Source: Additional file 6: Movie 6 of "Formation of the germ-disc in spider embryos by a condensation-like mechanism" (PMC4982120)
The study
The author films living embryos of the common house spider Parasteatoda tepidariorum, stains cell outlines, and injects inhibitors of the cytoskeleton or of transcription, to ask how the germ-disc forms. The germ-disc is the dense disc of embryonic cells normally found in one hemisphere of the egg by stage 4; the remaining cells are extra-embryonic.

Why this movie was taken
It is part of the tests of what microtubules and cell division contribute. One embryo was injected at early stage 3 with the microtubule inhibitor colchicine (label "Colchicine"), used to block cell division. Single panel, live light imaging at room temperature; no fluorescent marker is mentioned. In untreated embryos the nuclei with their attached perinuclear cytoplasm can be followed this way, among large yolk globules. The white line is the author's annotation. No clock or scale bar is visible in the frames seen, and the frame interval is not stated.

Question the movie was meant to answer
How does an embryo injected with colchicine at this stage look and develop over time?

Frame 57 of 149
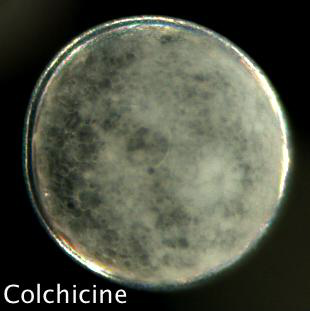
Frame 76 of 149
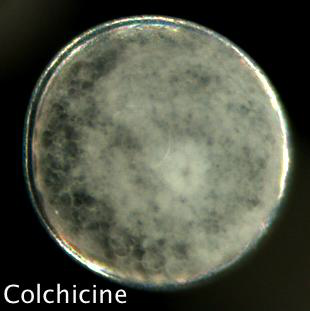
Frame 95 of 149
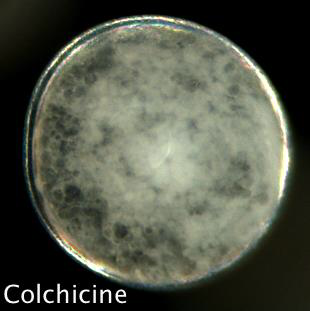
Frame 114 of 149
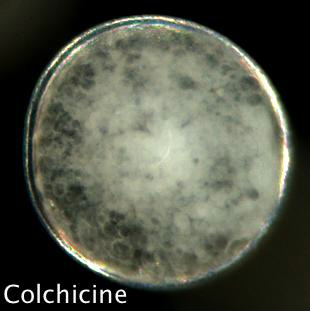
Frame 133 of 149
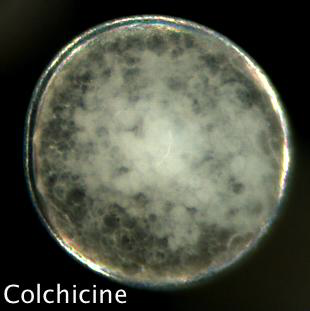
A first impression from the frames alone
The pale layer keeps condensing for most of the movie in an embryo whose microtubules should be blocked. Seen: surface features on several sides move toward a common centre, yolk becomes bare around most of the margin, and central yolk patches fade. Earlier notes put the shrinkage at about 7% per 16 frames. Rolling alone cannot bring opposite sides together. Known: colchicine blocks microtubule assembly and so spindles. Inference: a large part of disc-like condensation may run on a contractile or adhesive cortex without division. Alternatives are drug-raised contractility, partial dosing, loss of drug activity under illumination (colchicine is photo-inactivated by near-UV), or failing cells.

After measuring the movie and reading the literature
Spider germ-disc still gathers inward under colchicine
In one spider embryo injected with a drug that blocks microtubules and cell division, the pale sheet of cells keeps drawing together to the end of the movie; the source paper already reports that the disc forms without division and then degenerates, and an embryo with blocked actin draws together just as much without making a disc.

The tests that would establish the mechanism cannot be run here: tubulin and mitosis staining, an ethanol-injected sibling filmed alike, and a cell-death marker. The one available test of an actin-driven cortex came out against it. What follows concerns one colchicine embryo.

The pale layer does converge. Distances between tracked surface points, which rolling cannot change, shrink in 6 of 6 windows from frame 57 to 149, by 10% per 16 frames at first and 5.5% at the end. A fit of rotation plus convergence agrees, positive in 11 of 11 windows, and synthetic rotation and the still egg outline exclude a false signal. The last windows are only modestly above the scatter of an alpha-amanitin embryo that forms no disc (-4.0 to +3.4%).

'Condensing' needs narrowing. The pale share of the visible surface rises until about frame 105, because the disc rolls into view, and only then falls. Convergence points near the bright disc centre in 4 of 4 windows up to frame 117 (22-34 degrees) but 50-60 degrees away later, when the motion is one-sided and the sheet is lumpy and pulling off the shell. I infer condensation passing into degeneration, without a sharp boundary.

Among controls, the water-injected embryo converges while the disc forms and then nearly stops (-14.0%, then -2.3 and -0.8% per 16 frames). The cytochalasin D embryo speaks against the first reader's mechanism: it converges in 4 of 4 windows (-7.3 to -11.7%), though the paper shows clustering and blastoderm rupture, not a disc. Inward motion alone therefore proves neither disc formation nor a contractile cortex.

The source paper states the main point outright: colchicine blocks division but not germ-disc formation, and the disc forms from fewer, larger cells by a condensation-like mechanism. Figure 3 counts 27 control and 15 colchicine cells in equal boxes, one pair of embryos. The author used this movie to show it and adds that the disc degenerates. The supplement contains no further colchicine experiment.

What is left as new is a rate, and its persistence to the last frame. Microtubule loss raises contractility in cultured cells (PMC2705188), so a sheet that fails to stop is conceivable. But the rate declines, the embryo is dying, there is no clock, and clumping without a disc occurs in the same paper. The observation is sound; its central meaning is already published; the remainder is weak.

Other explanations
Rolling alone: excluded as sufficient, since distances between points shrink and synthetic rotation gives no false K. About 2%.
Zoom, focus or optics: against, steady outline and alpha-amanitin windows of both signs. About 3%.
All of frames 57-149 is degeneration or general clumping: for, cytochalasin D converges equally without a disc and the caption; against, smooth disc and axis near its centre up to frame 117. About 25%.
Drug-raised contractility as main contributor: for, nocodazole makes cultured cells contract through RhoA (PMC2705188, opened), and no plateau by frame 149; against, nothing tests it here, and the convergence rate declines rather than rises. About 10%.
Incomplete dose or photo-inactivated drug: against, perinuclear cytoplasm hardly visible (caption) and low cell count at 5 h in a sibling experiment; tubulin and divisions not tested in this embryo. About 8%. Rivals can overlap.

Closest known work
PMC4982120 (opened): same movie, same central claim of division-independent condensation. It does not quantify flow and calls the late phase degeneration. What is left as new: a rate, and convergence persisting to the last frame in one dying embryo.
PMC2705188 (opened at search words): microtubule loss raises contractility through RhoA; cultured cells, not embryos.
PMC9574639 (opened at search words): cites the source paper; no colchicine passage found.
PMC7399486 (not opened, abstract only): GEF-H1/RhoA after microtubule disassembly in cancer cells.

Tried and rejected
First combined control run returned nothing; split into checks. Movie 2 fits in frames 31-52 are disturbed by division and rolling (large rotations, one Kz of -1.41 at frame 46) and are not used for rates; after frame 64 Kz is 0.03-0.58, then mostly negative. The spherical fit in the alpha-amanitin embryo is noisy and slightly positive in several windows (Kz 0.68, 0.29, 0.31; 21 of 36 positive), so it was a weak negative control alone; pair distances were added. Pale area does not show steady shrinkage. Absolute rates not compared: no frame interval.
Tests needed but impossible here: tubulin and mitosis staining in this embryo, ethanol-injected siblings filmed alike, cell-death marker, colchicine with a myosin inhibitor.

